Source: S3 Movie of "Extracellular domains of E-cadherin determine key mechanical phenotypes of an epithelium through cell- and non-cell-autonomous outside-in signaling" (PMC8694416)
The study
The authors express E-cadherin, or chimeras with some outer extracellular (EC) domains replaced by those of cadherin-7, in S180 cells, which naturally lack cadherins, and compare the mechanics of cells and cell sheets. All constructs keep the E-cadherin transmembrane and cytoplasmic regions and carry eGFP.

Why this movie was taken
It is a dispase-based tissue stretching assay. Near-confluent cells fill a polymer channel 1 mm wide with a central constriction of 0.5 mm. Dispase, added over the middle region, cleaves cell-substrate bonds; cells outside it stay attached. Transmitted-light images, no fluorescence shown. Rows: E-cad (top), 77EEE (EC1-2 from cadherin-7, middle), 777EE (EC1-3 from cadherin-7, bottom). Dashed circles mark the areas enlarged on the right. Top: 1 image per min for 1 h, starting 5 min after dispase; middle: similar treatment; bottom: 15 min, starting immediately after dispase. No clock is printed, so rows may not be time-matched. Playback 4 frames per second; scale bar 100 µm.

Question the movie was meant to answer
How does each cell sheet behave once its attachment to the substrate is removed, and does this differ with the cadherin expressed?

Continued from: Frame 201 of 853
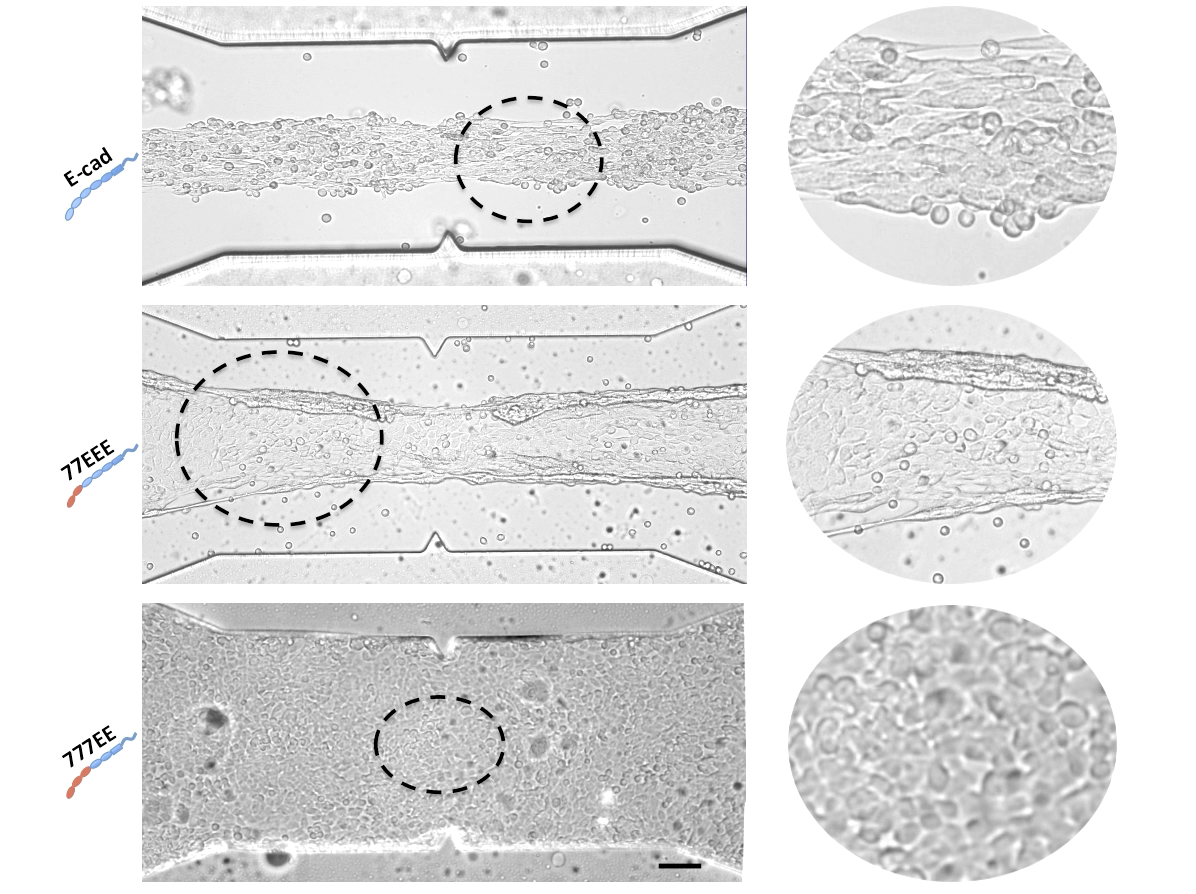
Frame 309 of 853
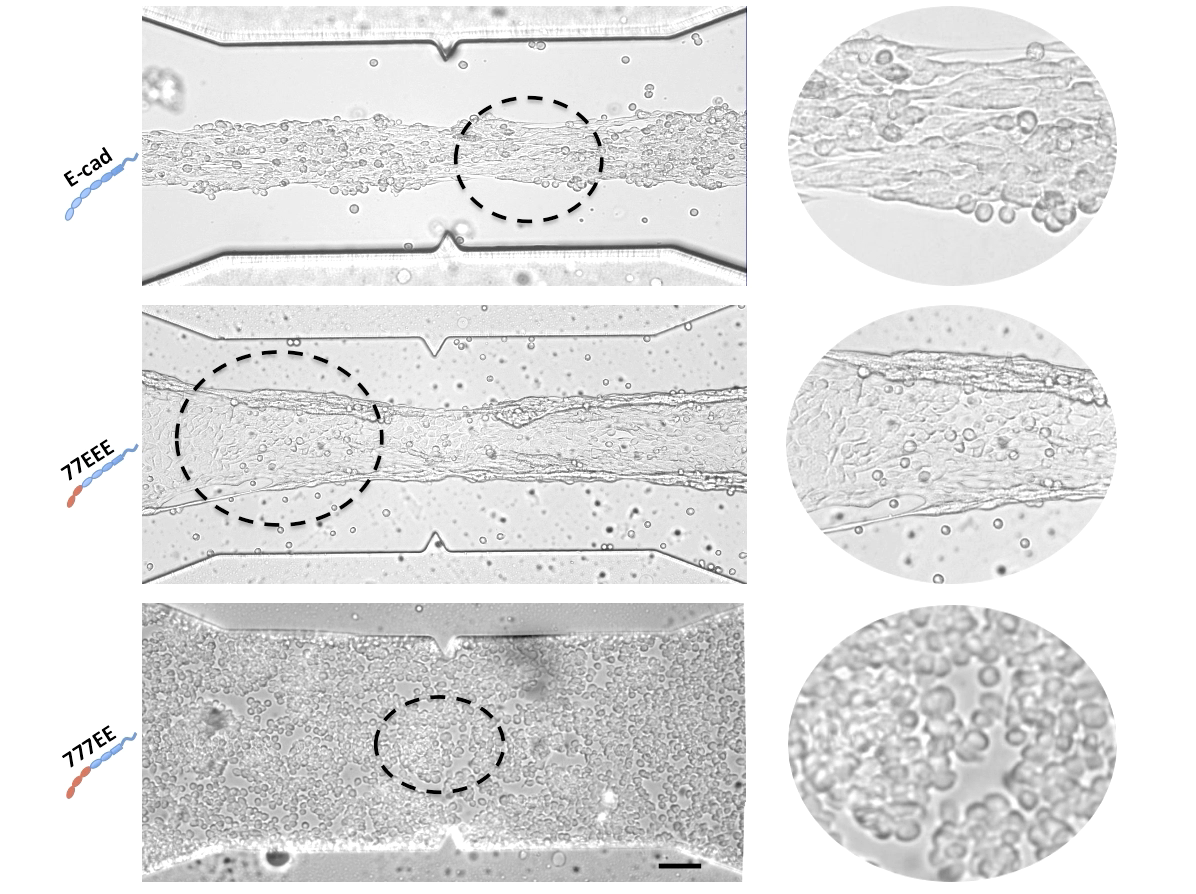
The 777EE layer breaks up again, almost certainly in a second pass of the same recording, so this is not an independent repeat. This pass shows the order more fully: cells first become more distinctly rounded, then a small space opens in the enlarged region; it widens and joins its neighbours as cells draw back into clumps, while gaps appear across the channel and then stop growing. Loosening anchorage probably lets cortical tension round the cells, and weak contacts yield at scattered sites before tension can pull the whole layer off the walls. Contacts within clumps persist, and patchy substrate release could still shape the pattern.

The E-cad strip now stretches as well as slides. Its marginal cluster moves about two cell diameters farther from the constriction, while tissue at the far end of the opposite side hardly moves, and the strip beside the constriction narrows by about 6%. Its elongated cells stay joined, which supports lengthwise tension carried through the junctions. The 77EEE sheet also keeps drawing in, by about 4% at the waist and 7% beyond it; its interior outlines look crisper and more lengthwise, but no tear opens.

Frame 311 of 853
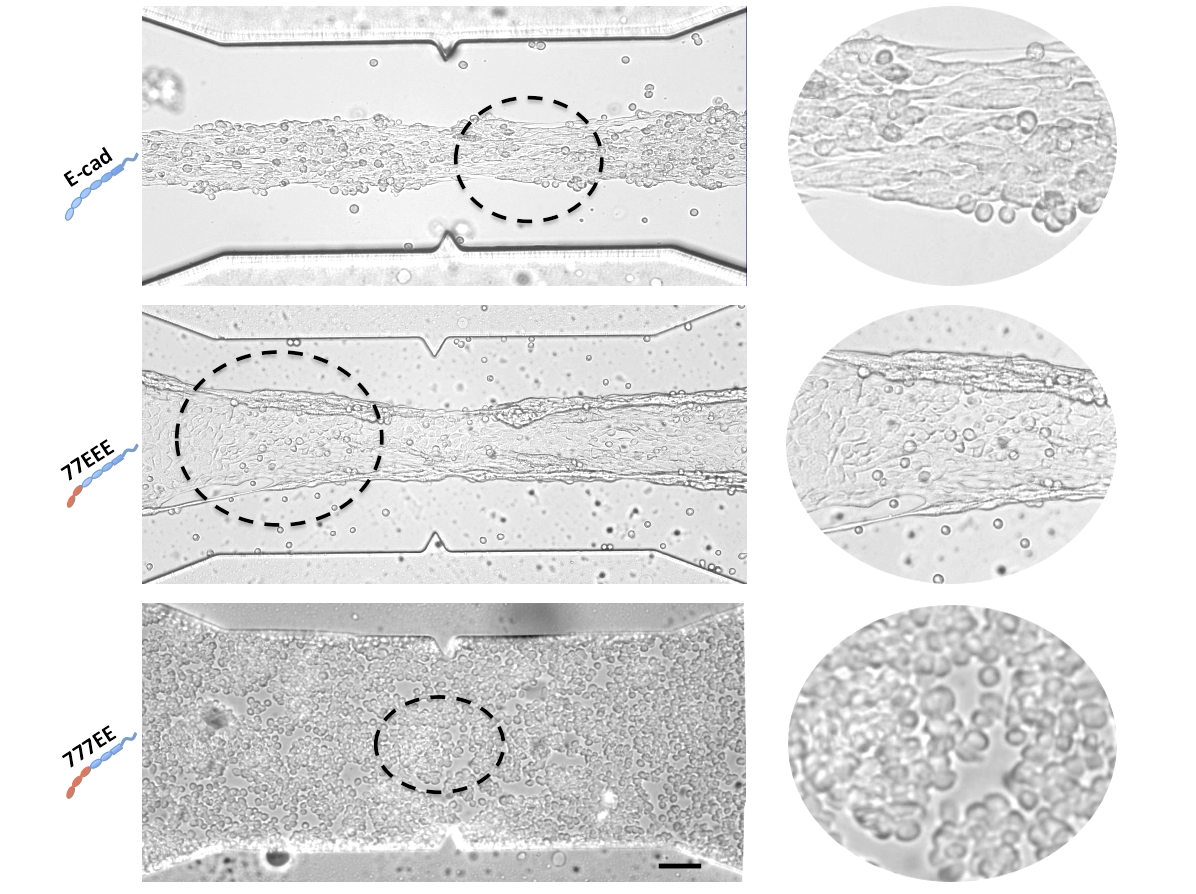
The three cell sheets hardly change over this short step, so the difference between them persists. The 777EE layer keeps the gaps already opened across the channel, and its rounded cells stay in much the same clumps without clear new retraction. A dark, out-of-focus patch has cleared from beside the constriction, so the cells and gap there are easier to see; that gap should not be counted as a fresh rupture. The enlarged 777EE view looks identical, probably because it has not yet advanced to a new image.

The 77EEE sheet keeps its marginal cords, narrow waist and continuous interior with at most tiny shifts, while a few loose cells or particles move in the medium beside it. Its junctions therefore probably still hold near mechanical balance. The E-cad strip looks the same, perhaps still the same recorded image, so it adds no new evidence.

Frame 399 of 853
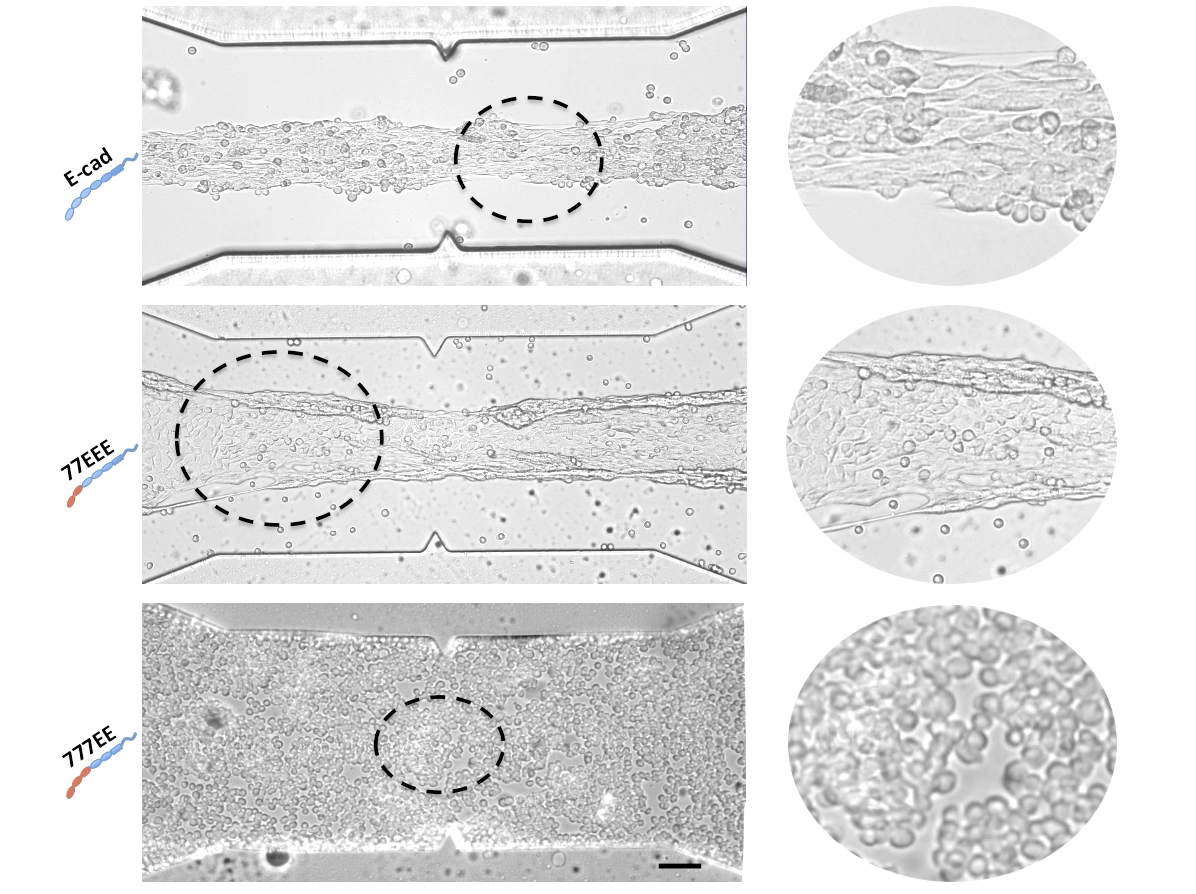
The E-cad strip keeps stretching beside the constriction. In the enlarged region, rounded cells on the strip nearest the constriction hardly move, while those farther along, including the marginal cluster, move away by about a cell diameter. The tissue between them lengthens gradually, its margin draws in, and spaces between the upper strands widen. The elongated cells remain joined end to end, so E-cad junctions probably carry lengthwise tension while some sideways contacts loosen or rearrange. Contraction of the thicker tissue on either side could supply the pull, which medium flow alone would explain less well, because cells on the same strip move by different amounts.

The 77EEE sheet keeps its cords and continuous interior, and its inward creep is slowing, with only a few micrometres lost at the waist. In the 777EE layer, a few cells at the edge of the main gap shift, but the clumps and gaps otherwise persist. Local contacts still hold without reconnecting the layer, and no new large-scale tear appears.

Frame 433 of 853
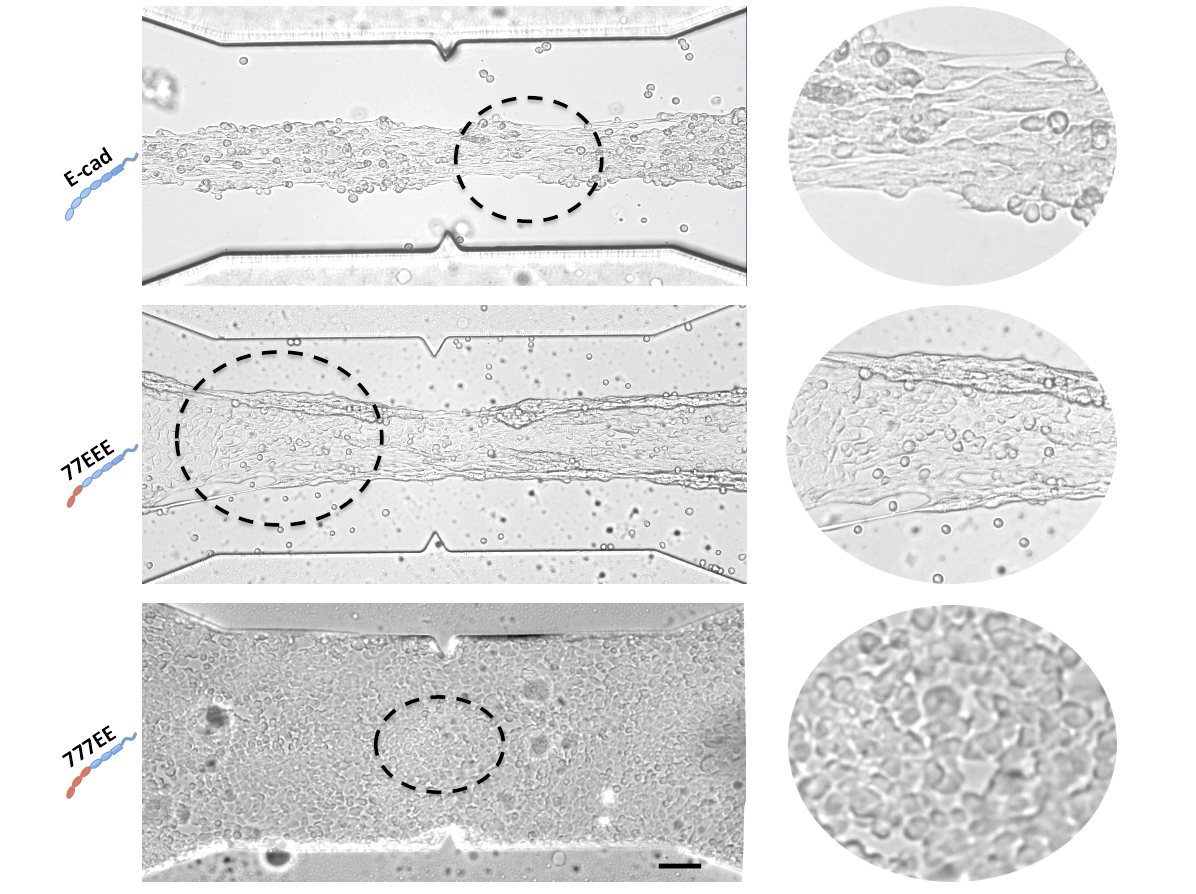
The E-cad strip keeps thinning slowly beside the constriction without breaking. In its enlarged region the lower margin draws inward and spaces between the upper strands look more open, yet the elongated cells still join end to end and the marginal cluster stays attached. This supports the earlier idea that lengthwise tension passes through E-cad junctions while sideways contacts yield or rearrange, probably with cells sliding past one another.

The 77EEE sheet holds its cords, waist and continuous interior. Far from the constriction its lower cord gives outward by about 10 µm in one step and then draws most of the way back, perhaps a brief slip of anchorage that contraction takes up again, but no tear spreads.

The 777EE layer has not re-adhered: its gaps vanish abruptly, so the recording has almost certainly restarted for a third pass. The packed layer then follows the same course, with cells rounding and a small space opening between them in the enlarged region while the sheet still reaches both walls. Contacts thus appear to yield locally before any sheet-wide retraction, but this replay adds no independent evidence.

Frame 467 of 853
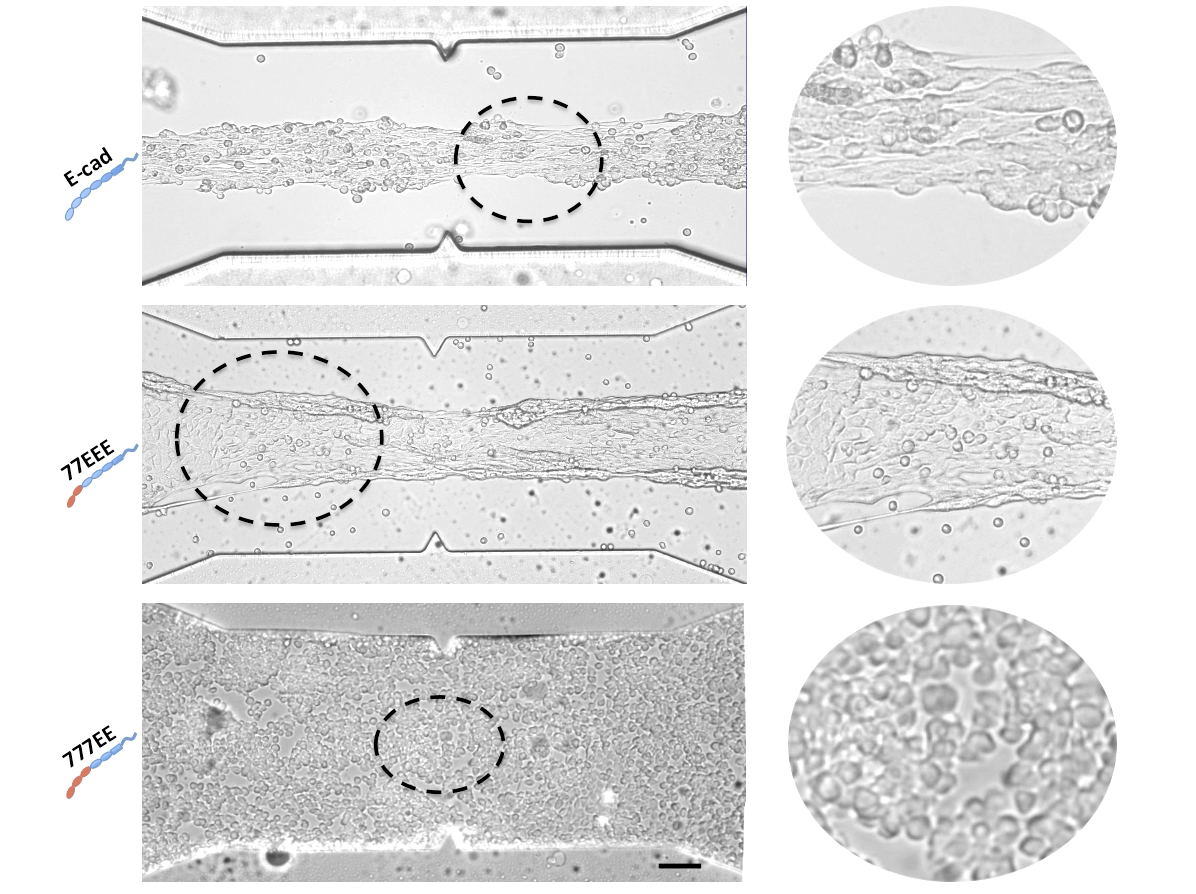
The 777EE layer loses cohesion cell by cell, in the same replayed sequence as before. In the enlarged region, cells round up progressively and the small space widens, then extends between neighbours toward a large central cell. That cell stays in place while its contacts are lost on one side, and further gaps open near the edge of the view and toward the left of the channel. The layer still reaches both walls, so separation again precedes any sheet-wide retraction. Probably, cortical tension rounds cells as dispase frees them and 777EE contacts peel apart, though uneven substrate release could decide where gaps start.

The E-cad strip keeps stretching slowly beside the constriction. The marginal cluster and nearby round cells move away by a fraction of a cell diameter, while cells nearer the constriction move less. The elongated cells between them stay joined, so their junctions still appear to carry the load. The 77EEE sheet does not visibly change: its cords and thin interior hold.

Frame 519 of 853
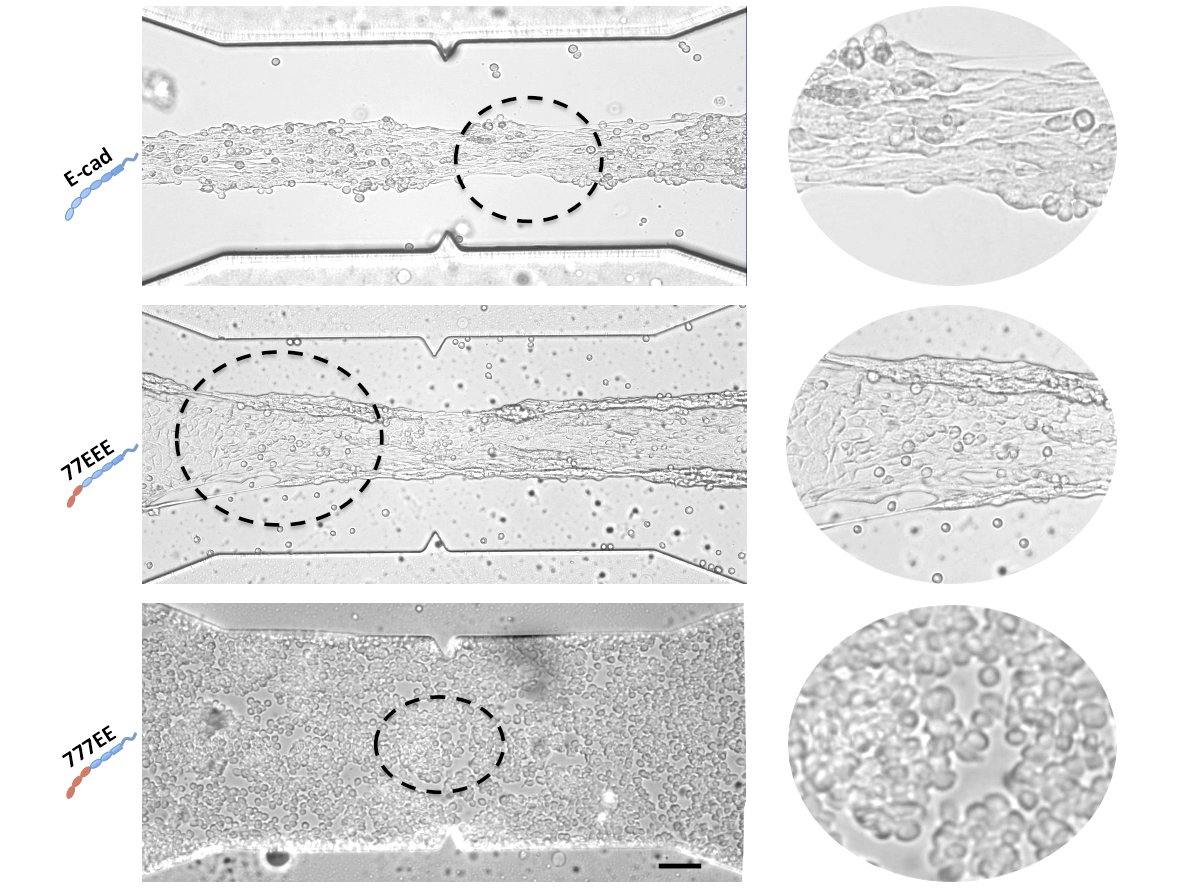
The 777EE layer separates further along gaps already present, in the same replayed sequence. In the enlarged region, cells at the gap edges round up and draw back into lobed clumps. The space spreads around the large central cell, which now looks smaller and rounder, as expected if it loses neighbours and spread area together. Small gaps also multiply across the channel, yet the layer still reaches both walls. Contraction therefore seems to be relieved over one or a few cell diameters rather than passed along the sheet, although uneven loss of substrate grip could still set where gaps form.

The E-cad strip keeps lengthening slowly: its marginal cluster moves about half a cell diameter farther from the constriction, while cells nearer it hardly move, and the elongated cells between stay joined.

The 77EEE sheet stays continuous, but the blunt end of its upper cord beside the constriction looks slimmer. This may be slow stretching or unfolding of gathered tissue under the tension that still narrows the sheet slightly; focus could contribute.

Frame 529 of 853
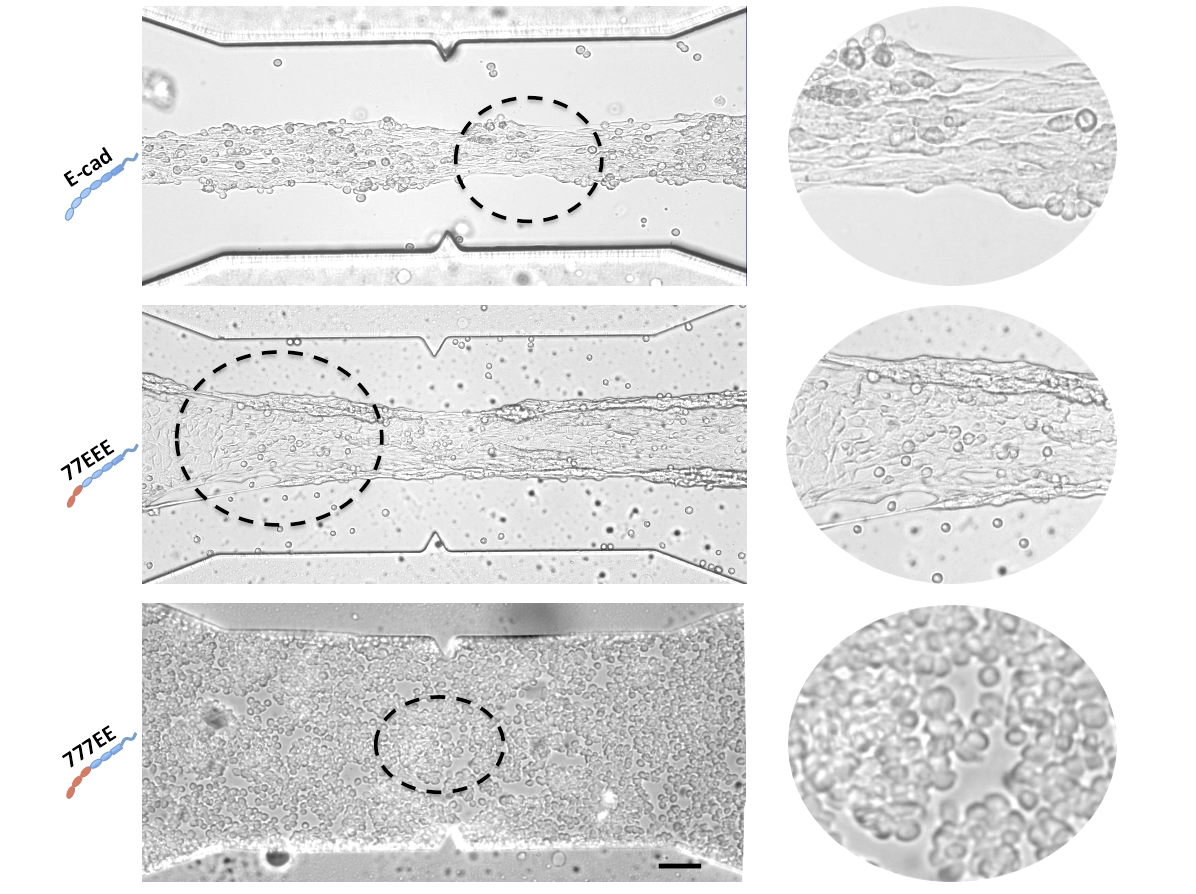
The 777EE layer stays broken into clumps separated by gaps, while the other two sheets remain continuous. Gaps around the constriction look slightly clearer, but an out-of-focus shadow has just moved off the tissue, and the same clearing occurred in the previous pass. This is therefore more likely replay and better visibility than new rupture. The enlarged 777EE cells look identical, probably because that view has not yet advanced, so they cannot show whether the contacts have stabilised.

The E-cad strip shifts slightly again: a few rounded cells on its surface change position and the marginal cluster moves a fraction of a cell diameter farther from the constriction. The elongated cells beneath remain joined, so slow stretching probably continues, with loosely held surface cells rearranging more freely than the cells that carry the load.

The 77EEE sheet looks identical, even to its loose cells, and probably still shows the same recorded image. It therefore says nothing for or against the slow unfolding suggested at its upper cord.

